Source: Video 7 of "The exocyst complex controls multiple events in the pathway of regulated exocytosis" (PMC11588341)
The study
The authors use the salivary gland of Drosophila melanogaster larvae, which packs mucin ("glue") proteins into secretory granules, to test what the exocyst, an eight-subunit vesicle-tethering complex, does in secretion.

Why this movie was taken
It follows granules and an exocyst subunit live, near the gland lumen, in a dissected gland with no knock-down, from a late larva (grown at 18°C, about 240 h after egg laying). Sgs3-dsRed (red) is a tagged mucin, the granule cargo; GFP-Sec15 (cyan), expressed with fkh-Gal4, marks an exocyst subunit. Left panel: merge; middle: Sgs3-dsRed alone, grey; right: GFP-Sec15 alone, grey. L, gland lumen; the white circle marks the region to watch. Single confocal slice, not deconvolved. Scale bar 5 µm. A clock is printed, but its units are unclear: the methods give 0.67 s per frame, the caption 32 frames in 0.32 s.

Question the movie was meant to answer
What happens over time to the granule in the circle beside the lumen, and where is GFP-Sec15 relative to it?

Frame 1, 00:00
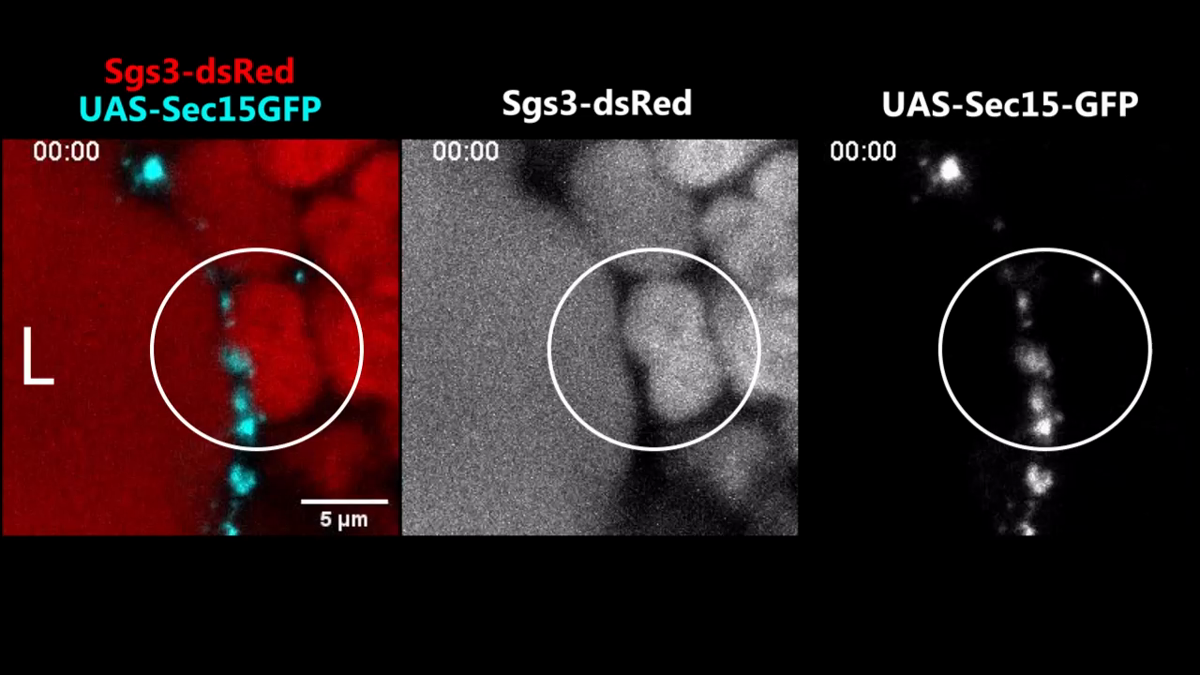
The larval salivary gland is an epithelial tube whose cells pack mucin glue into granules several micrometres wide, then secrete it into the lumen at the end of larval life. In other work on this gland, a granule reaches the apical membrane, is tethered and fuses through SNAREs; actomyosin then assembles around it and squeezes the viscous cargo out. The exocyst is thought to bridge vesicle and plasma membrane before fusion, with Sec15 as the subunit that binds vesicle-bound Rab GTPases. The movie asks where Sec15 sits as one granule meets the apical surface.

Secretion is already under way, since Sgs3-dsRed fills the lumen. The circled granule, about 5 by 8 µm, still appears closed: its mucin is brighter than the lumen's, and a dark strip of apical cytoplasm and membrane separates them. Its two-lobed outline suggests two granules merging or pressed together. GFP-Sec15 forms discrete clusters along that strip, several of them directly between granule and lumen, with almost none around the rest of the granule, as expected of tethering sites, though overexpression could enlarge the clusters. The granule just above has dimmer, lumen-like mucin and no clear boundary with the lumen, so it has probably already fused. A single slice could miss a narrow pore.

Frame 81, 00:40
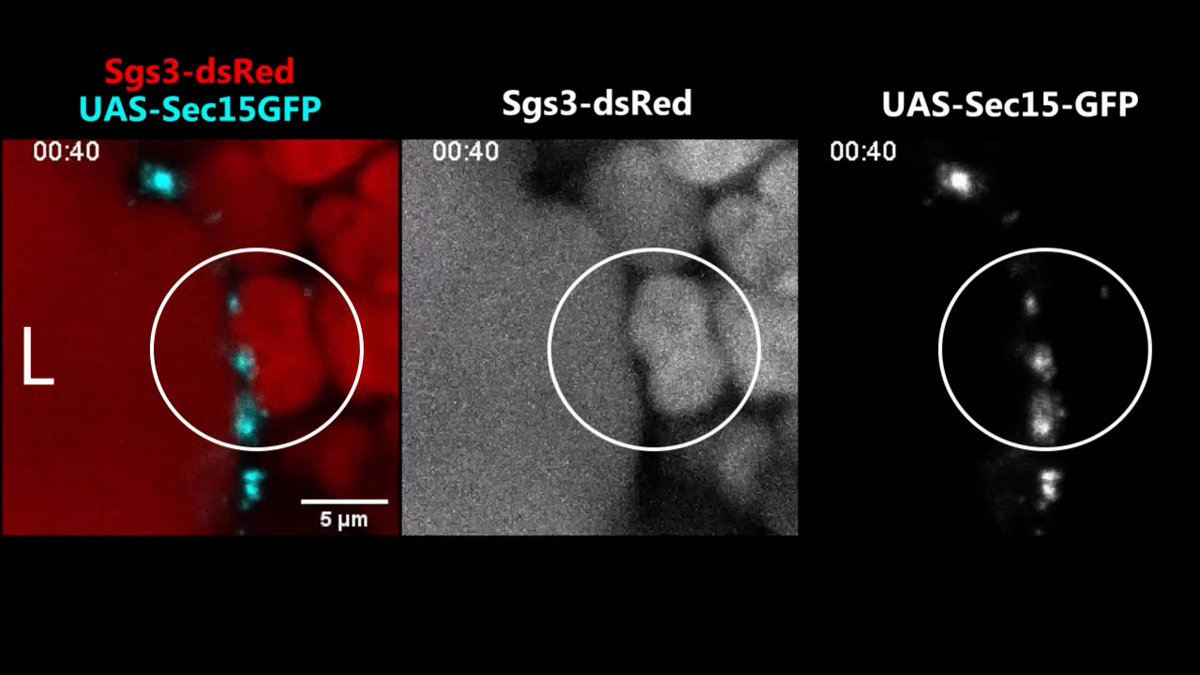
The granule stays docked but unfused throughout this interval. Its mucin remains brighter than the lumen's, the thin dark strip still separates the two, and it neither swells nor shrinks. Its waist also persists, so if these are two merging granules, they are not rounding up quickly, perhaps because the cargo is viscous or neighbours press on them.

GFP-Sec15 stays at the granule's lumen-facing side while the clusters themselves remodel. The one at the waist becomes more compact, the two below it blend into a broader patch, and the small spot at the granule's far upper corner fades. Sec15 has therefore been at this contact for at least this long without visible fusion, which fits a tether holding the granule before SNAREs act. Slight tissue drift through the slice could account for some of the fading and reshaping.

The dim granule above has not collapsed, so if it has fused, its emptying is slow or stalled.

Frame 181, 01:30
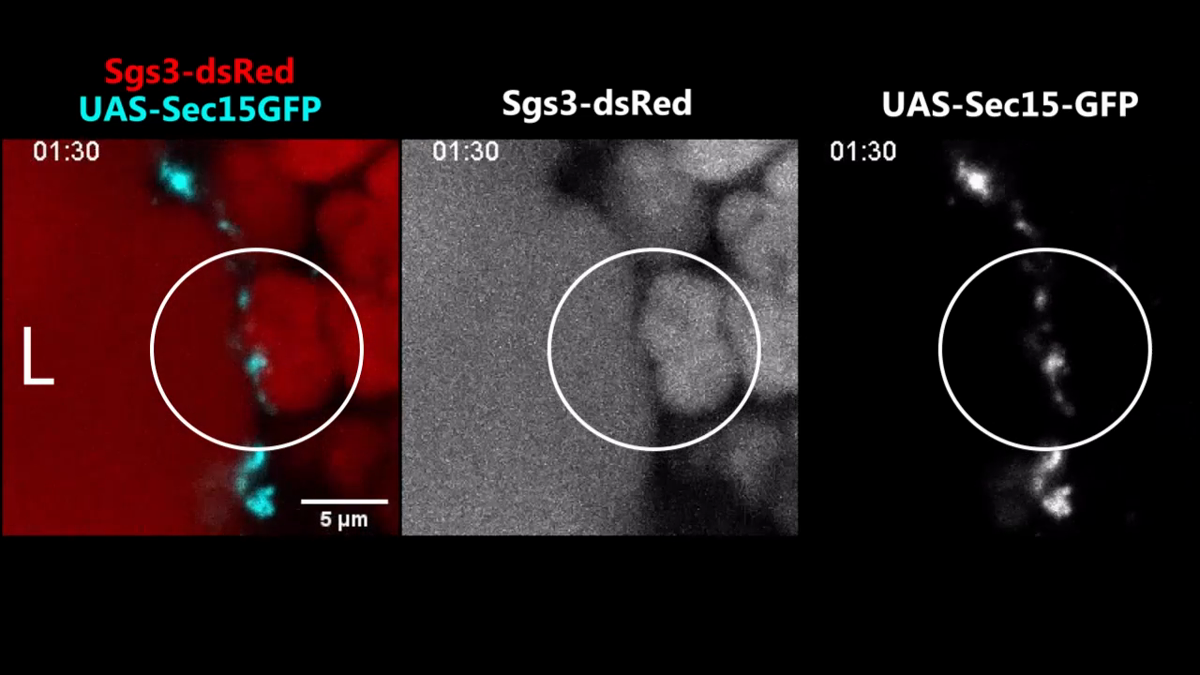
The granule remains docked and apparently unfused, while the Sec15 clusters at its apical contact redistribute. Its mucin is still brighter than the lumen's, a dark boundary still separates the two, and its two-lobed outline has not rounded up or shrunk.

The broad GFP-Sec15 patch beside the lower lobe moves about 2 µm along the apical strip, past the end of the granule, and joins the cluster below as an irregular chain. It leaves a small punctum by the lower lobe, which ends up linked to the waist cluster by a thin tail. The waist cluster and the upper punctum stay with the granule as the tissue drifts slightly. Sec15 is therefore mobile along the apical domain but retained at a few contact sites, which probably mark where tethers engage both membranes. Membrane moving through this single slice could also reshape the clusters.

The spot at the granule's far corner has not vanished, as I implied earlier; it persists dimly. The dim granule above still has not collapsed.

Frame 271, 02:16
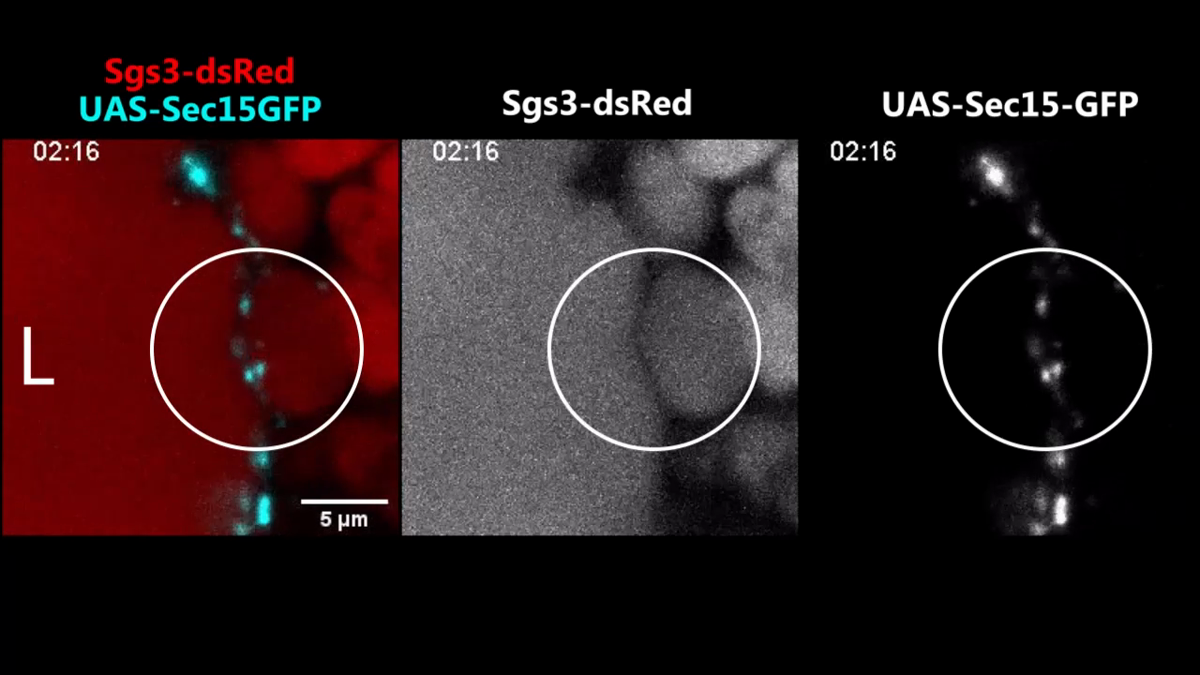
The granule has now almost certainly fused with the apical membrane. It stays bright and two-lobed until at least 02:08, then loses about 30% of its mucin signal by 02:16, ending roughly 15% below the adjacent lumen, while the lumen and neighbouring granules hold steady, which argues against bleaching or a focus shift. Both lobes dim together, so they were probably already one compartment. At the same time the granule loses its waist, rounds up and bulges toward the lumen; its cross-section grows by about 12% at 02:12 and then begins to relax. Probably a pore opened, and water and ions entered, hydrating and diluting the packed mucin while membrane tension rounded the granule. In other work on this gland, swelling and rounding mark fusion (PMC10501449). It has not collapsed, so actomyosin squeezing has yet to show. A thin dark line still separates it from the lumen, so the pore is probably narrow or outside this slice.

GFP-Sec15 was at this contact before fusion and remains there: the upper punctum persists and the waist cluster now appears as two adjoining spots. Sec15 does not spread over the fused granule.

The granule above keeps mucin close to the lumen's level, with little of the bleaching that sealed granules show, so it may well already be open to the lumen, although a boundary is visible there.

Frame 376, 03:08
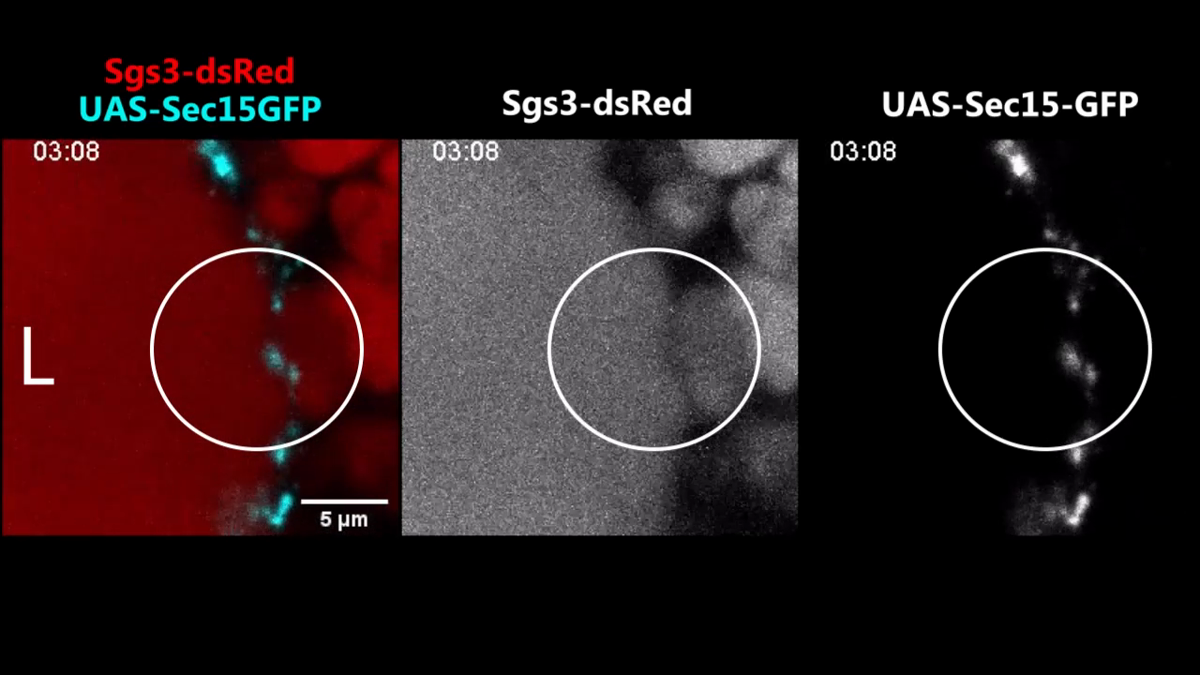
The fused granule now narrows, but its contents stay dilute. Its lumen-facing edge retreats about 1.7 µm and the bulge flattens, while the bright granules behind move less than 0.3 µm, so the compartment shrinks from roughly 6.5 to 5 µm across. The apical surface on either side also retreats, by about 0.5 to 1.4 µm, so part of this belongs to the whole surface and not to emptying of this granule. Its mucin settles about a quarter below the adjacent lumen's level. Free exchange would bring the two together, so the pore is probably narrow, although bleaching in a small compartment could contribute. In other work on this gland, actomyosin squeezes fused granules (PMC4686765, PMC10501449); actin is unlabelled here, so that driver is inferred. The lumen-like granule above dwindles from about 15 to 4 µm² with its mucin level almost unchanged, so it may be emptying too, or slipping out of the slice. The boundary with the lumen becomes fainter, but no pore is resolved.

GFP-Sec15 remains on the lumen-facing side. The upper punctum persists, while the waist cluster loosens into several dimmer spots, then gathers with a neighbouring faint patch into a short chain. Sec15 thus outlasts fusion at the contact, without coating the shrinking granule, which suggests that tether disassembly is slow or that Sec15 belongs mainly to the apical membrane.

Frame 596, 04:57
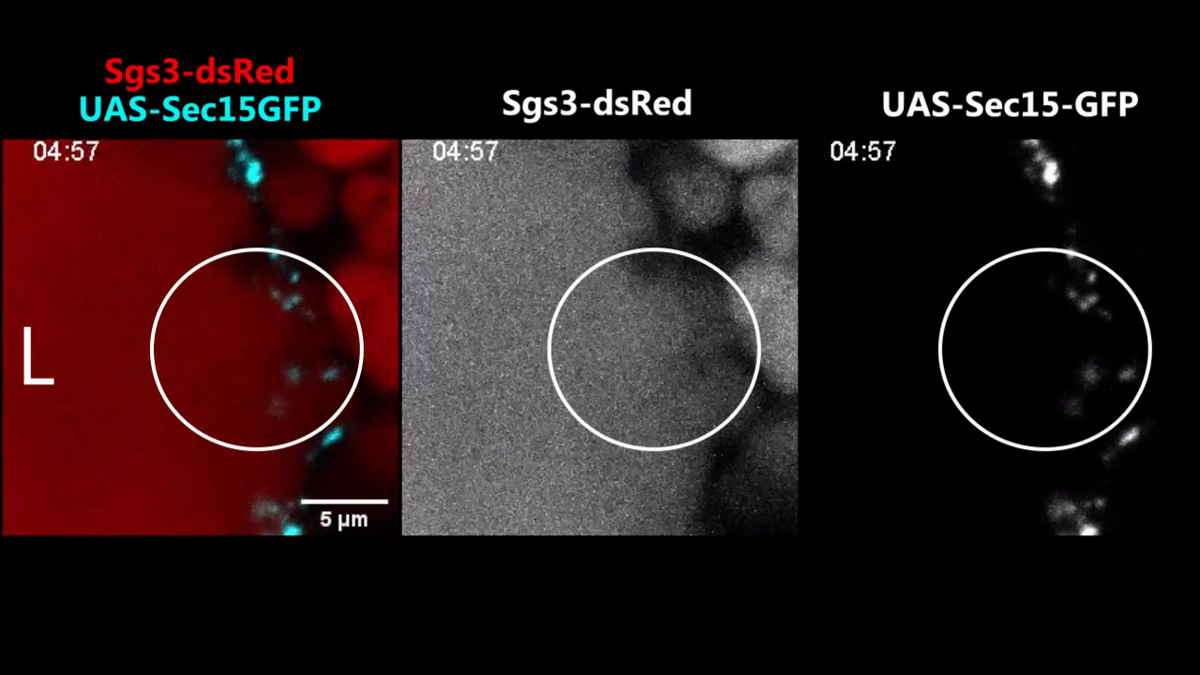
The fused granule shows a second abrupt loss of mucin and then stops being a separate compartment. Mucin at its lower end rises almost to the lumen's level by about 03:42, obscuring the dark boundary there, then drops by about 40% between 04:30 and 04:36 over a patch roughly 5 by 3 µm. The lumen, the bright granules behind and most of the upper half barely change. The speed matches the first fusion, so another body of mucin, perhaps mostly outside this slice, has probably opened into the lumen or into this compartment; a local shift of the slice is not excluded. The boundary is clear again from 04:36 to about 04:52 along a narrower compartment, then is lost by 04:57, when mucin runs unbroken from the lumen into the former granule, dimming with depth, beside a dark wedge of cytoplasm. Probably the pore widened, or its mouth came into this slice.

GFP-Sec15 shows no burst at the second loss. The upper group stays near the upper shoulder, and the waist cluster contracts to one spot by 04:02, then dims by 04:57. A deeper spot, already present within the patch, brightens only after its mucin drops. The clusters below retreat toward the cell. Sec15 thus probably follows the remodelling apical membrane. It forms no coat, which argues against a continuous role in squeezing, at least for the detectable pool.

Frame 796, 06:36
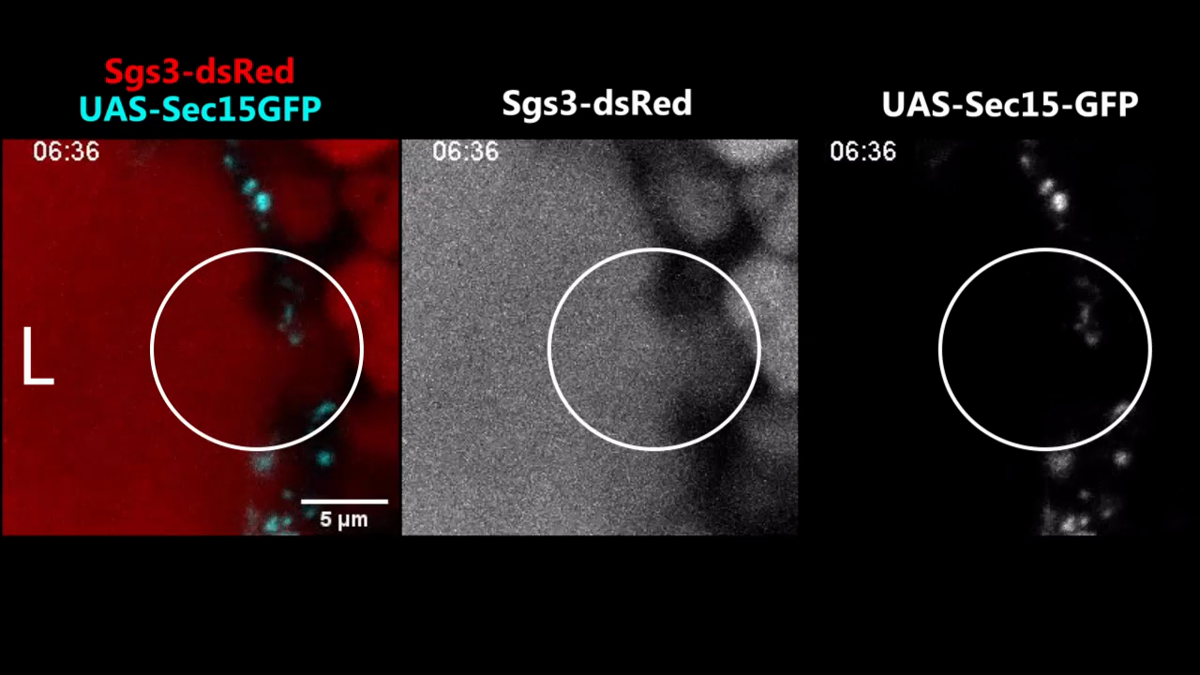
The fused granule persists as a recess open to the lumen; apical cytoplasm first closes on its sides, then its width nearly steadies. The lower shoulder darkens deep in the recess from about 05:24 to 05:48, and nearer the mouth until about 06:10, while the upper shoulder thickens gradually until about 06:02. From then on a strip of mucin about 4 µm wide runs between them toward the bright, intact granule behind, with its mouth slightly wider. Mucin dims with depth, but its level along the middle of the strip stays nearly constant throughout, so continuing cargo expulsion is not shown. The membrane may be being retrieved or squeezed inward, although drift through the slice could produce similar narrowing.

GFP-Sec15 now flanks the opening. The upper group gathers into a short, dimmer chain on the upper shoulder. The waist spot is gone by about 05:06, while a faint patch on its lumen side grows into a streak and then moves about 3 µm to the lower shoulder. Another cluster on the lower flank moves about 2.5 µm the same way, so that flank shifts more than the upper side does. The deeper spot stays along it. Sec15 thus seems to move with apical membrane at the rim, with no visible coat lining the recess.

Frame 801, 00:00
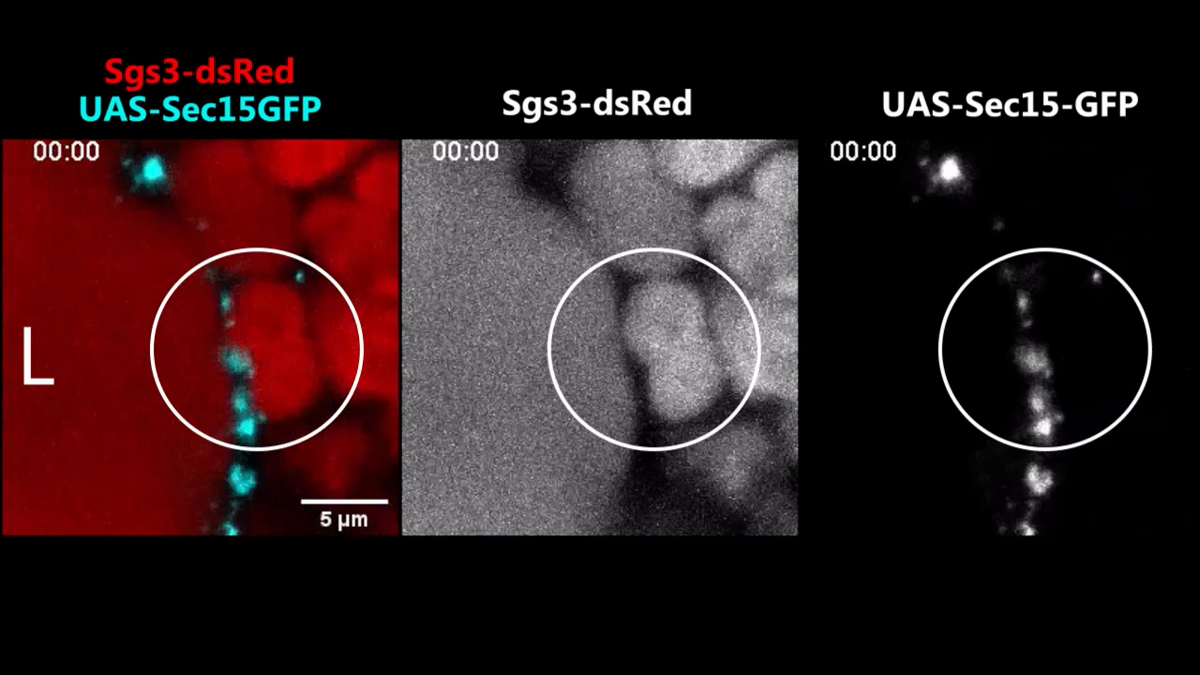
The clock has returned to 00:00 and the movie is replaying from its start, so the intact granule's reappearance is not re-formation or a reversal of secretion.

Seeing the first and last states together supports the earlier sequence: a docked granule packed with concentrated mucin, sealed off by apical cytoplasm, becomes a narrowed, lumen-like recess. GFP-Sec15 already sits at the lumen-facing contact before fusion, as expected of a tether. By the end, its dimmer puncta flank the opening, about 3 to 5 µm deeper toward the cell, as the apical surface remodels; bleaching and tissue drift could contribute to the dimming and displacement. This timing fits tethering but cannot show that Sec15 is required.

The granule above again starts wide and lumen-like, whereas a smaller, dim compartment with a thick dark border occupies that region at 06:36. The small one came into view as the wide one dwindled, so they may be different granules. Lumen-matched mucin at the start suggests that the wide one had fused before the movie began.

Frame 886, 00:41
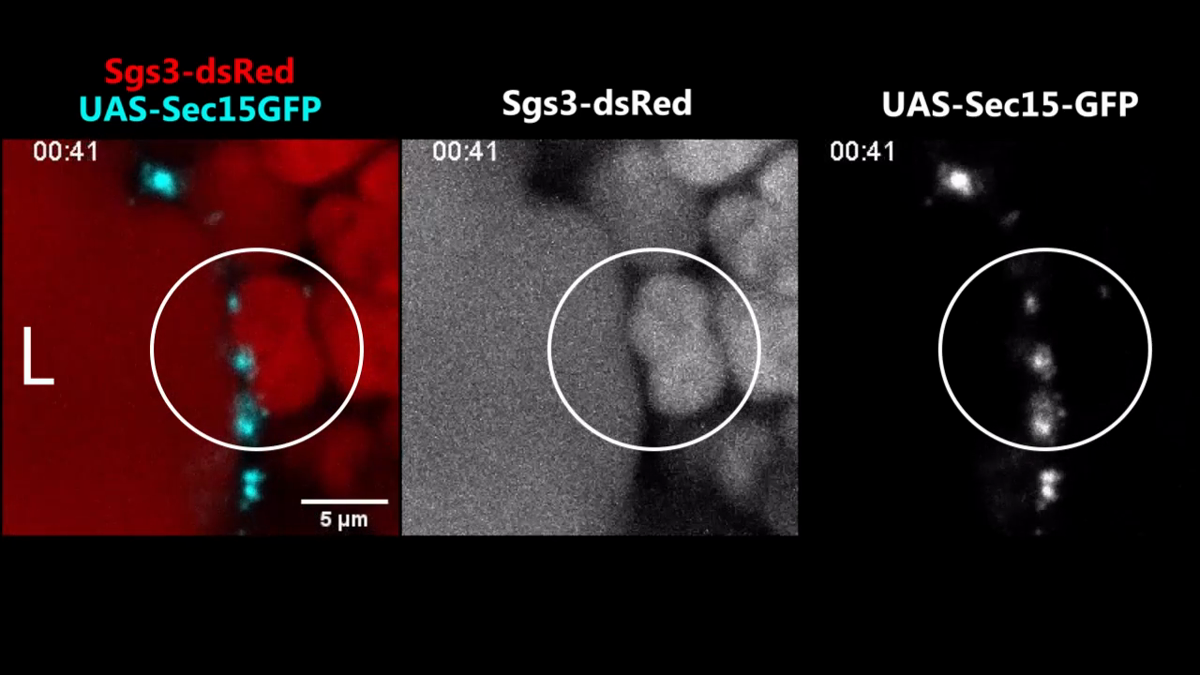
This is the replayed opening, so it shows the same docked, unfused granule and is not independent evidence. Its mucin stays concentrated, and the apical strip and its waist persist. Because fusion comes only between 02:08 and 02:16, Sec15 occupies this contact for at least about 130 clock units beforehand. Sec15 arrival alone therefore does not set off immediate fusion here; a later step, perhaps SNARE engagement, probably limits the timing.

The Sec15 clusters remodel at different rates. The waist cluster tightens gradually, mostly by about 00:35, while the faint spot just under the upper punctum dims. The cluster beyond the granule's lower end resolves into two spots by 00:27. The far-corner punctum holds until then, but is much dimmer by 00:35. Tethers may be exchanging or regrouping, though slight drift through the slice could contribute.

The lumen-like granule above keeps its size, so if it has already fused, its emptying is slow.

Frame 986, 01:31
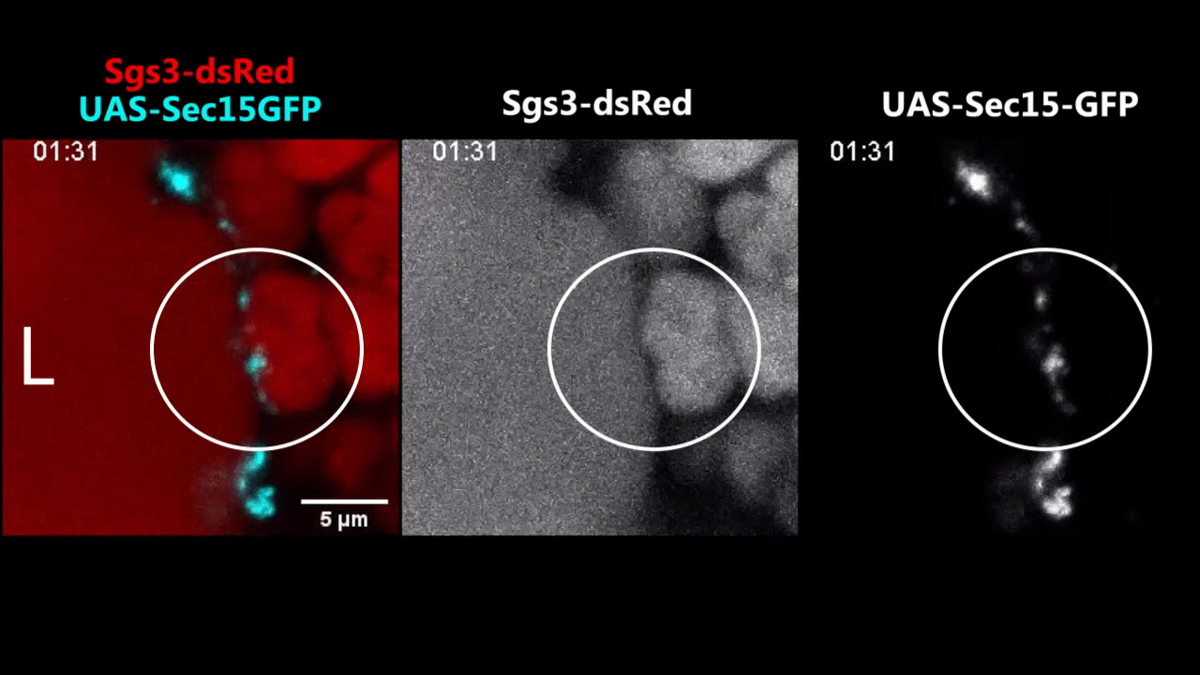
This is the replay of the docked phase, so it adds no independent evidence. The granule stays sealed, two-lobed and brighter than the lumen, while Sec15 regroups along its apical contact.

The order is clearer this time. The GFP-Sec15 patch beside the lower lobe does not simply slide away, as I said at 01:30: it splits by about 00:59. A small punctum stays against the granule, while the larger part stretches along the apical strip and nears the cluster below by about 01:07. The thin tail joining the small punctum to the waist cluster appears only by 01:31. The waist cluster and upper punctum move only with the tissue. Some Sec15 thus probably stays engaged with the granule while the rest follows apical membrane, though membrane tilting through the slice could also split a patch.

Sec15 puncta also become clearer along the lumen-facing edge of the dim granule above, where its boundary sharpens slightly; drift could explain both.

